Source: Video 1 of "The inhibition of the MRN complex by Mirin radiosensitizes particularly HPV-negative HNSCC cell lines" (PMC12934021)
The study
The authors treat human head and neck squamous cell carcinoma lines and normal skin fibroblasts with Mirin, an inhibitor of the MRN (Mre11-Rad50-Nbs1) DNA repair complex, and ionizing radiation (IR), alone or combined, and test the cells' responses.

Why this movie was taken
It is a representative scratch (gap closure) assay. The caption says Cal33 (HPV-negative); this is unsure, because the sparse cells at the start and the recording length may fit Detroit 562 (also HPV-negative, Video 2) better. Cells were seeded in two-well silicone inserts, whose removal leaves a gap. Unlabelled live-cell images, no fluorescent marker. Four wells: upper left, DMSO control; upper right, 2 Gy IR; lower left, 30 µM Mirin; lower right, Mirin + IR. Mirin or DMSO was added 3 h before irradiation. One image per hour; printed clock is dd:hh:mm, 0 being directly after IR, running from 0:01:00 to 3:21:00. No scale bar.

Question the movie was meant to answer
Do cells move into the gap in each condition, how fast, and do the four conditions differ?

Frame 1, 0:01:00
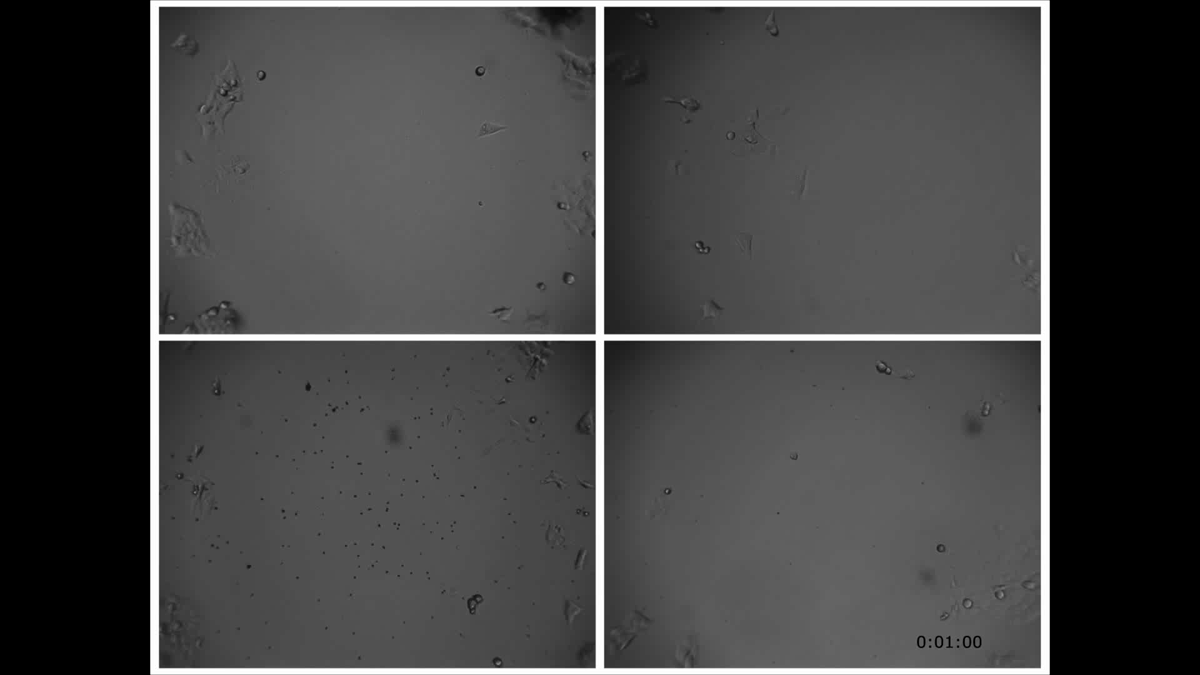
Squamous carcinoma cells border a cell-free gap left by the silicone insert, and closing it draws on two processes. Cells crawl by pushing out actin-driven lamellipodia and gripping the substrate through integrins, often as sheets held by cadherin junctions. Over nearly four days, division also supplies new cells, so closure will not measure migration alone.

The experiment probes whether DNA damage and its faulty handling limit this. From other work, 2 Gy causes tens of double-strand breaks per cell. MRN binds broken ends and activates ATM, and Mirin blocks Mre11 nuclease activity and MRN-dependent ATM signalling. Arrest, failed mitosis or death could therefore slow filling as much as weaker motility.

One hour after irradiation, all four gaps are open. The control has small cohesive islands along both margins and one spread, tapered cell inside the gap, probably polarized. Elsewhere cells are scattered or in small clusters. Some are round and refractile, so loosely attached, mitotic or dying; one frame cannot say which. Breaks and their repair are invisible here, and no treatment effect can be read yet. The margins are sparse and uneven, especially in both irradiated wells, so starting density could itself bias closure. The specks in the Mirin-only gap are much smaller than cells, perhaps debris or drug precipitate.

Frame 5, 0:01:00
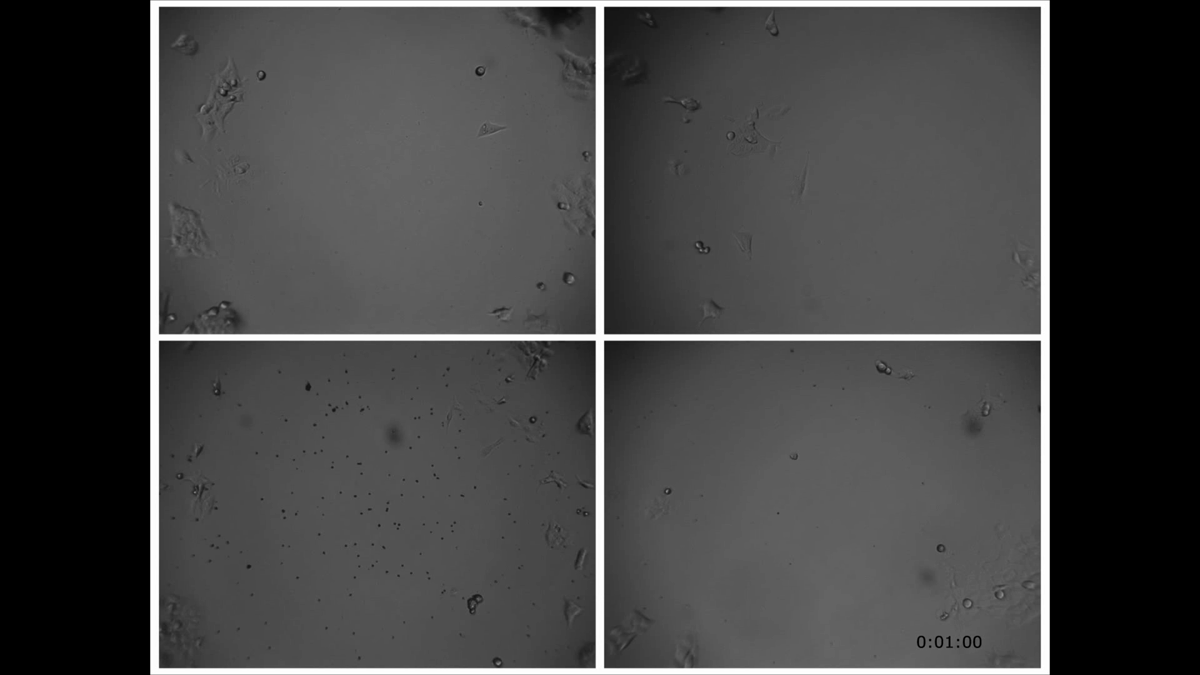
The cells have not moved on in time: the clock still reads 0:01:00, and every cell and particle keeps its position in all four wells, so there is no migration, division or death to report.

The same hour is only rendered more clearly, which shows that some cells are flatter than they first looked. In the 2 Gy well, cells beside the gap have thin, broad skirts around a thicker body, probably lamellae. In the Mirin + IR well, the round cells near one margin lie on or beside a faint, widely spread group. Such thin cytoplasm barely changes the light path, so it has little contrast without a label.

This tempers my earlier remark about sparse irradiated margins: they are still sparse, but flat cells there were underestimated. Attached, spread cells are present in both irradiated wells an hour after the dose, though that does not show that they can migrate or divide.

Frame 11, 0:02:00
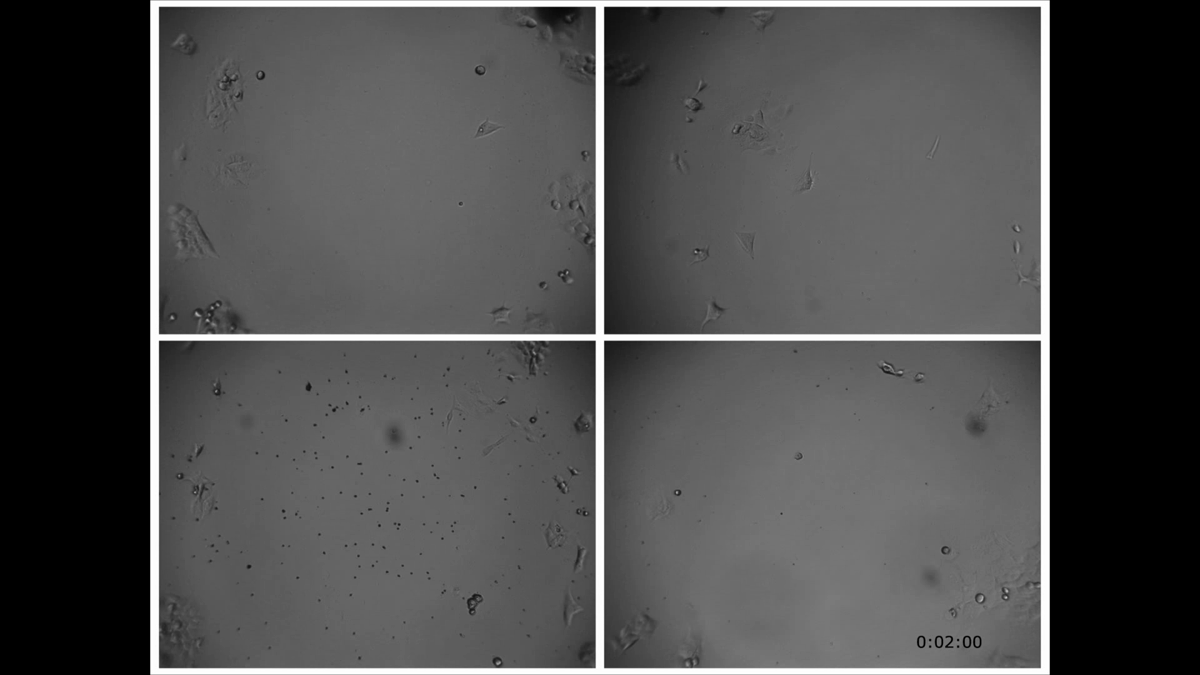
Cells in all four wells are remodelling their shape and attachment more than they are advancing, and no gap has measurably narrowed in this hour. In the control, one island has pulled its gap-facing side into a straight, tapered edge, probably through contractile actomyosin under tension, while a neighbouring cell has drawn in its finger-like projections and become fan-shaped.

Irradiated cells are clearly motile. The slender cell beside the 2 Gy gap has become shorter and broader, and an elongated cell now sits farther out in the gap; it may have crawled in or settled from the medium, as one hourly step cannot tell. In Mirin + IR, a rounded pair has given way to a flat, spread cell and another has stretched out, which fits reattachment or spreading after mitosis. Early DNA damage evidently does not block actin and adhesion turnover.

Mirin-only cells change least, though some at one margin have become more compact. The specks there hold their positions, so they are probably stuck to the substrate.

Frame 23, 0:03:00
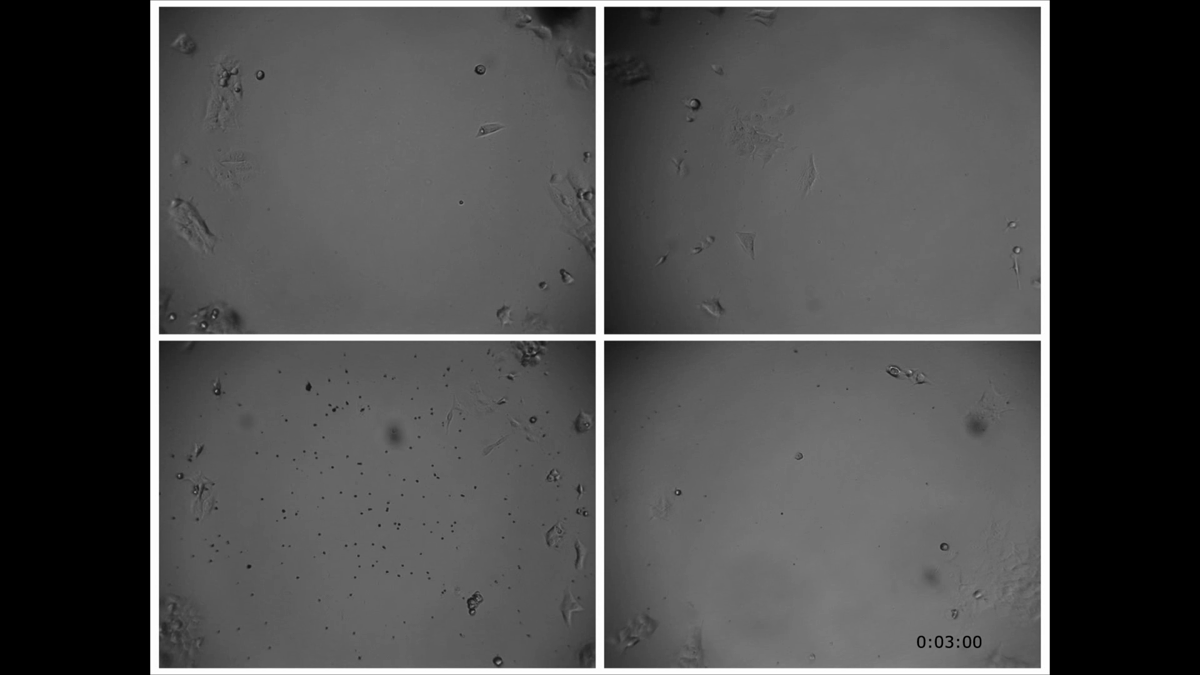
Cells are mostly flattening and tightening their contacts, so the margins become better anchored while every gap stays wide open. In the control, rounded cells at one margin have given way to a smooth, stretched sheet, probably through integrin adhesion and lamellar spreading, and the lone gap cell has lengthened from a fan into a spindle with little net travel.

The 2 Gy cells remain active. A cluster beside the gap has spread into a broader, thinner group without its prominent round cell, and its neighbour has elongated. Farther back, a compact cell or pair has been replaced by slender cells, through either separation or division. The elongated cell out in the gap is gone, so it was probably weakly attached or drifting rather than an early migrant.

In Mirin + IR, several round cells over the flat marginal group have disappeared or become less distinct; spreading or detachment could explain this. Mirin-only cells again change least, apart from a marginal cluster rounding up.

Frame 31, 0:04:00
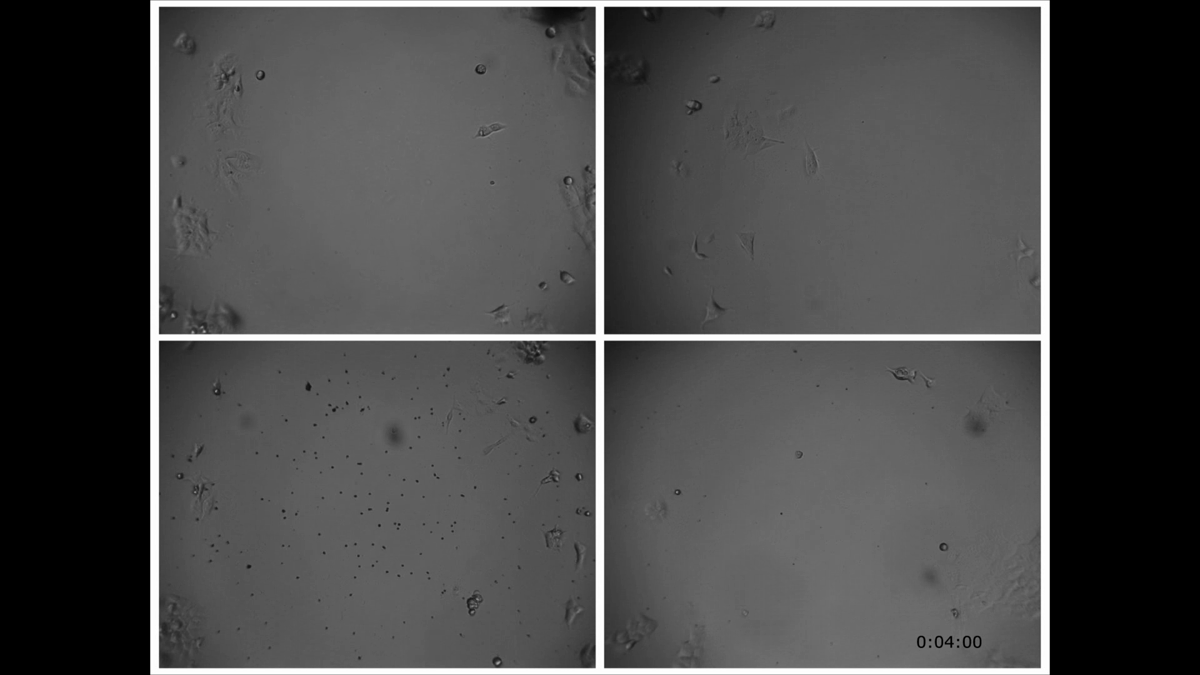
Cells in the irradiated wells are still gaining and reshaping adhesions without net advance, so all four gaps remain open. In the 2 Gy well, the cluster beside the gap has pulled its thin outer cytoplasm into a more compact group with one long, pointed process toward the gap. This could be a leading protrusion or a tail left by retraction. Its neighbour has changed from a spindle to a teardrop with a broad end, so polarity is still being remade. At the opposite margin, a spread, angular cell now stands where round, spiky cells were, which fits attachment and flattening.

In Mirin + IR, the rounded chain of cells has become a tapered body and a separate small cell, so spreading still works with both treatments, although a flat cell elsewhere has become compact.

The control's lone gap cell now looks two-lobed, perhaps from division or a constricted body; rounded cells at its margin could be entering mitosis or loosening. Mirin-only cells again mostly hold position.

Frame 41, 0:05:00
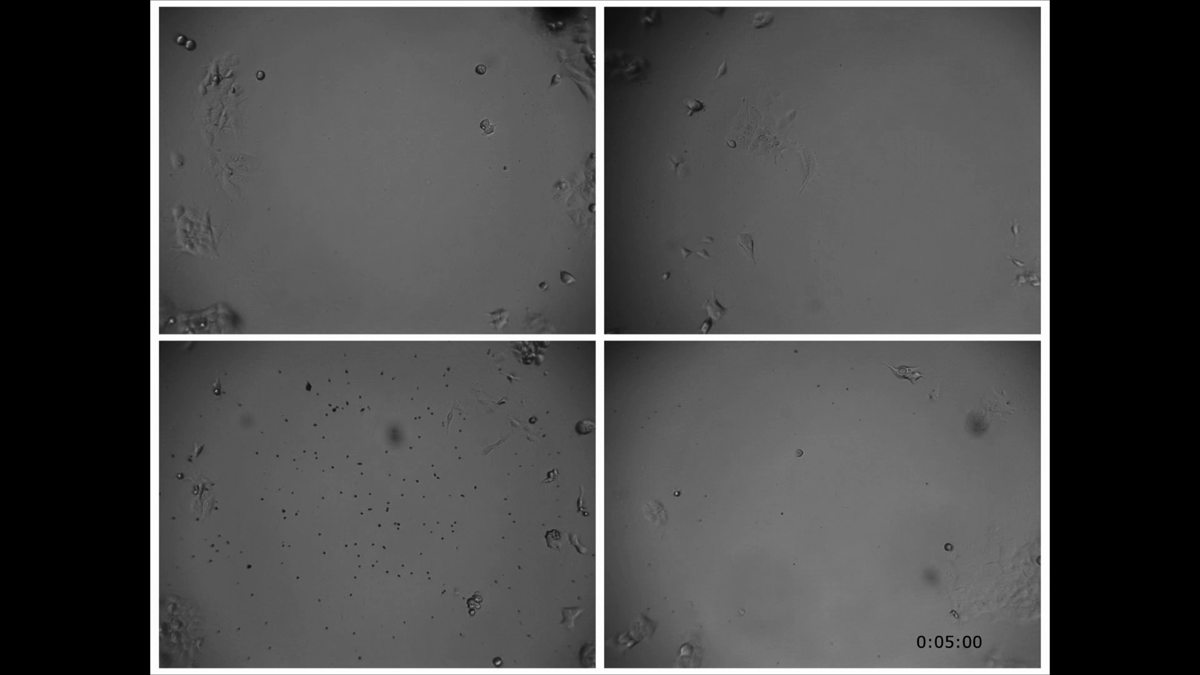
The control well now shows its strongest sign of division: where one compact cell sat behind the margin, two equal, round, refractile cells lie pressed together, as sister cells do around cytokinesis, although two cells rounding up together would look similar. The lone gap cell has drawn in its tapered ends and become a compact but still two-lobed body, which could be a cell dividing or two closely apposed cells; the lobes do not settle which.

In the 2 Gy well, the gap-facing cluster has withdrawn its long process and spread flat again, with only short spikes reaching toward its slender neighbour, which has curved round to face it. The process did not lead an advance, but the two are now close enough to make contact. Several small bodies replace a bent cell behind the cluster, through division, separation or fragmentation. From other work, 2 Gy delays G2 cells from entering mitosis for hours, but these few events cannot test that.

In Mirin + IR, the small cell beside the tapered body has moved slightly and flattened, while a cell at the opposite margin has rounded. Mirin-only cells change modestly, and all four gaps stay open.

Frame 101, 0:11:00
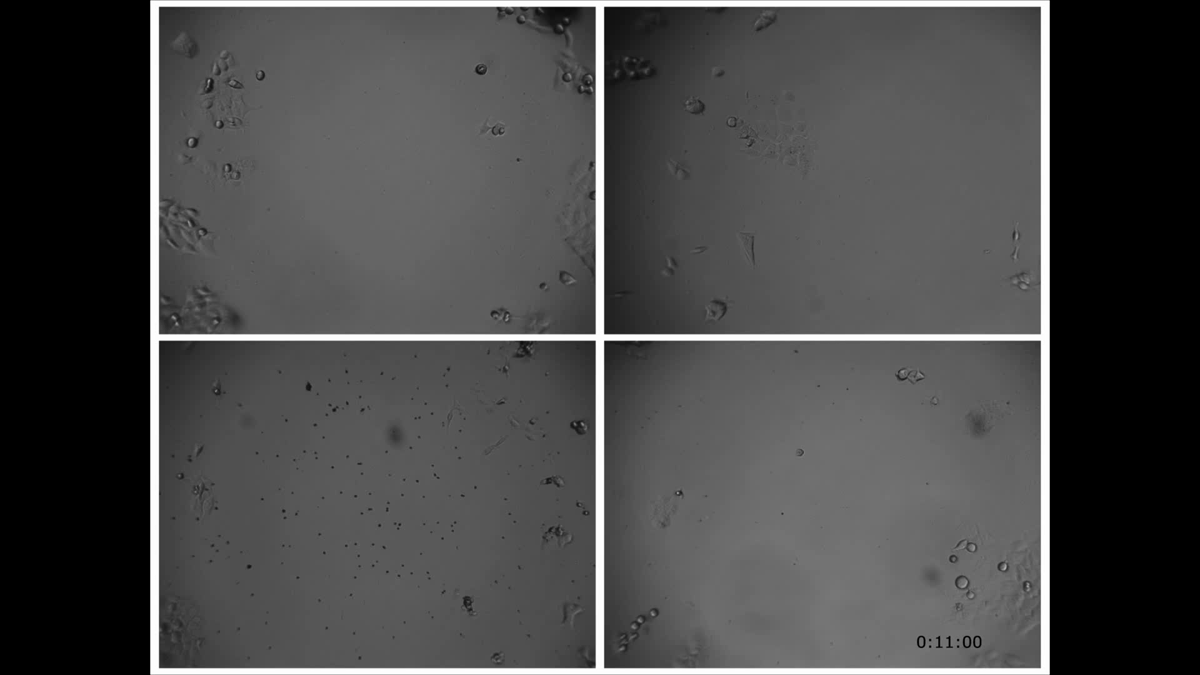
Cells in the Mirin + IR well are rounding up in numbers. From about 9 h, several bright, round cells of different sizes, one unusually large, stand out on or beside the flat marginal sheet, and rounded cells form a chain at the opposite margin. Mirin is known to weaken the radiation-induced G2/M checkpoint (PMC3642328), so damaged cells could be entering mitosis without the normal delay; loss of adhesion or early death would look the same. Re-spreading as pairs would favour mitosis.

In the control, the refractile pair has flattened within an hour, which fits daughters re-spreading after division. The compact gap cell opens into two: one spread, one round and beside or on top of it from 6 to 8 h. So it had divided or had been two cells all along. By 11 h the round partner is itself a doublet.

In the 2 Gy well, the slender neighbour joins the gap-facing cluster: a process bridges them at 6 h, and by 9 h it forms the cluster's tip, so the patch grows partly by recruiting a neighbour. Its rear edge gains a few round cells. Mirin-only cells mostly hold position, but one multicellular clump shrinks to a small, dense body by 9 to 11 h, suggesting death or detachment. No gap has closed appreciably.

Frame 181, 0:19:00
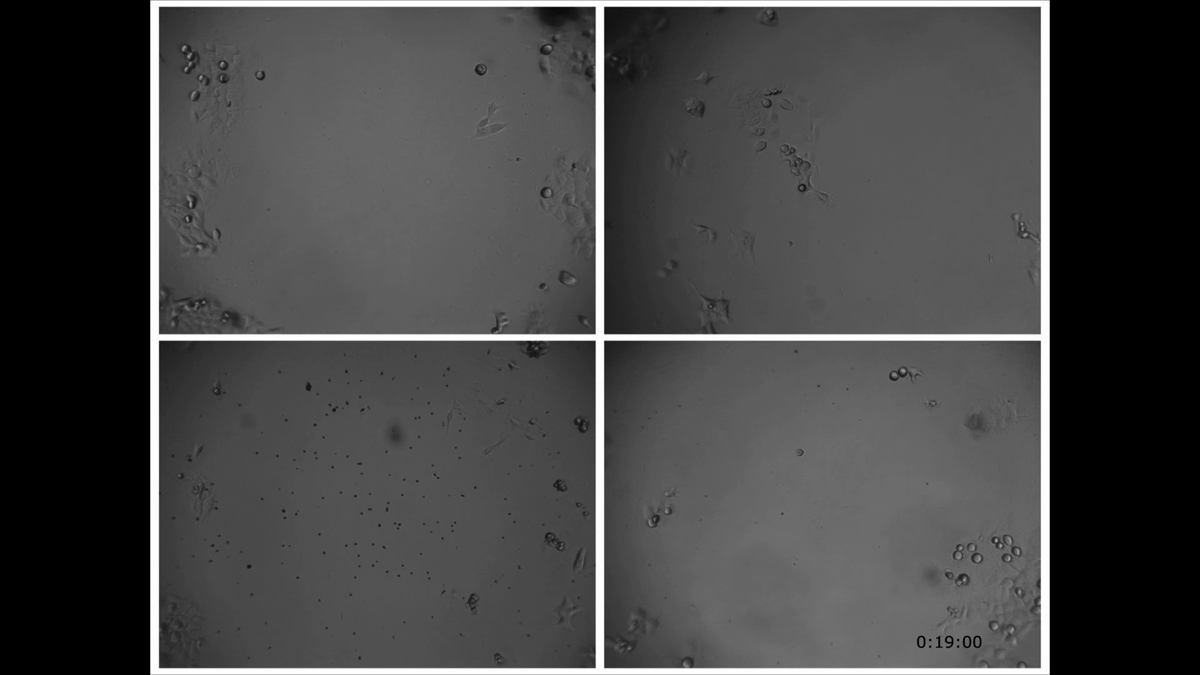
Cells in the irradiated wells are increasingly rounding up, while all gaps stay wide open. In Mirin + IR, many more refractile cells now sit over the marginal sheet, and two round bodies rise from a flat group at the opposite margin by 14 h. At the upper edge, a spread cell rounds at 18 h and is an equal doublet at 19 h, so at least one cell under both treatments appears to divide. The chain of round cells has largely flattened, so rounding can be reversible. The unusually large round cell stays round from 10 to 18 h, far longer than a typical mitosis, and is lobed by 19 h: late, abnormal cleavage or blebbing before death could explain it.

The 2 Gy cluster kept its sheet for hours, then rounded along its gap-facing side by 17 to 19 h, with a spread cell at the tip advancing slightly.

Control margins also gain round cells, so rounding is not damage-specific. The gap group spreads as three cells by 13 h and about four by 18 h, supporting division.

In Mirin-only, marginal clumps on one side compact. The spindle cells, and both groups on the opposite side, keep the same outlines since the start, with no ruffling. That fits dead or paralysed cells still stuck to the substrate better than healthy stationary ones.

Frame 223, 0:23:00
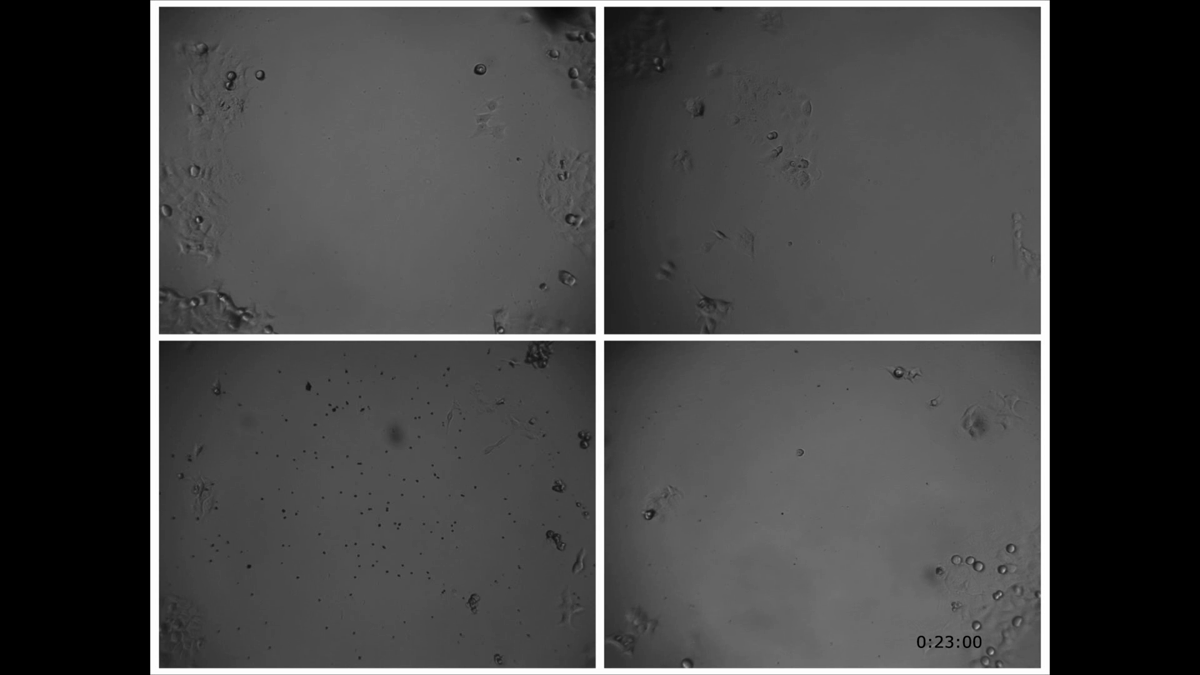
Rounding in the 2 Gy well is proving largely reversible: the beaded cells along the cluster's gap-facing side flatten progressively from 20 h, leaving a thin, coherent patch with only a few compact bodies. This fits re-spreading after mitosis, perhaps released from G2 delay, or recovered adhesion. The spread tip cell pulled back by 20 h, so its slight advance was not sustained.

In the control, round cells appear and vanish within the marginal sheet hour by hour, and a close pair sits there at 23 h, suggesting ongoing division. The sheet has a smoother, bulging edge, probably from spreading and cell addition. Two isolated round cells stay put and unspread throughout, too long for typical mitosis.

In Mirin + IR, many refractile cells persist over the sheet, though fewer than at 19 h; re-spreading, detachment or death could each contribute. One round pair has partly re-spread. Mirin-only clumps stay compact, and one at the margin protrudes farther into view, perhaps by growth or sliding. All gaps remain wide open.

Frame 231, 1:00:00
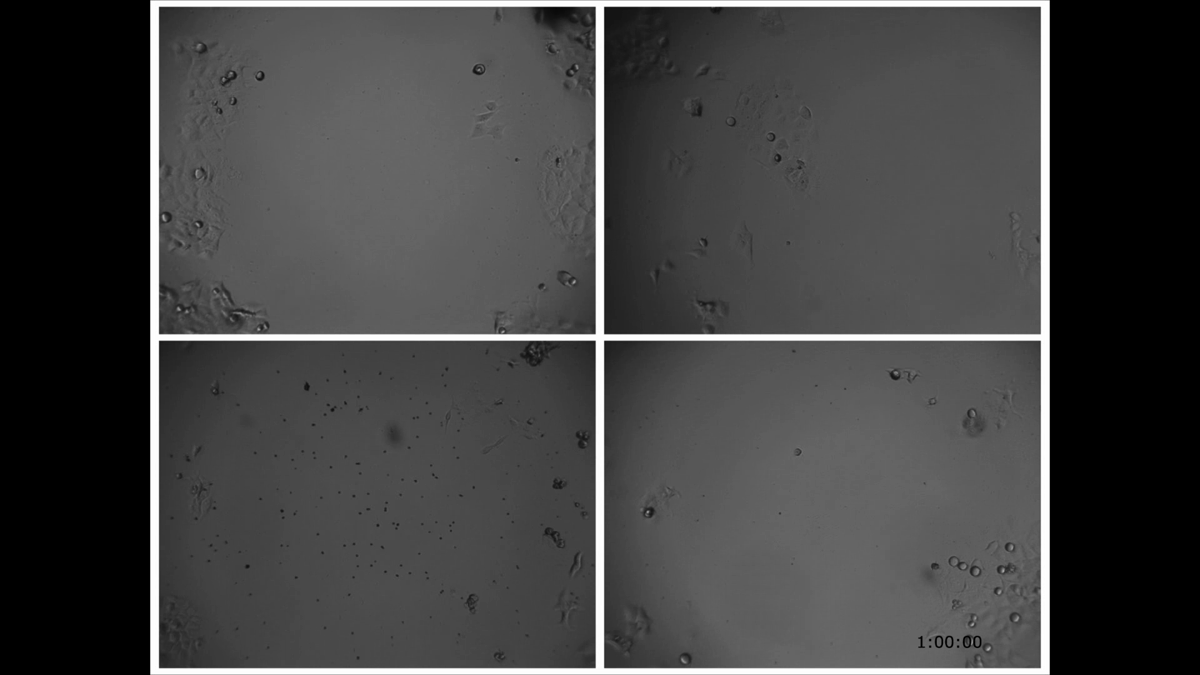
The control cells appear to be completing a round of division: in the island at one margin, the close pair seen at 23 h and the round cell beside it have flattened within an hour into a sheet with distinct cell outlines. This quick return supports mitotic exit, with daughters rebuilding integrin adhesions and cell contacts. New round cells appear at the opposite margin. The group out in the gap is now clearly several angular cells touching one another, so it probably grows by division more than by recruiting migrants.

In the 2 Gy patch, cells are rounding again, one at its rear and one where a bent cell lay, so the flattening after 20 h was not a lasting end to rounding. Mitotic entry or adhesion loss could explain this.

In Mirin + IR, most round cells stay unspread, unlike the control's, which suggests delayed mitosis, poor attachment or early death. Mirin-only cells barely change, and no gap narrows measurably.

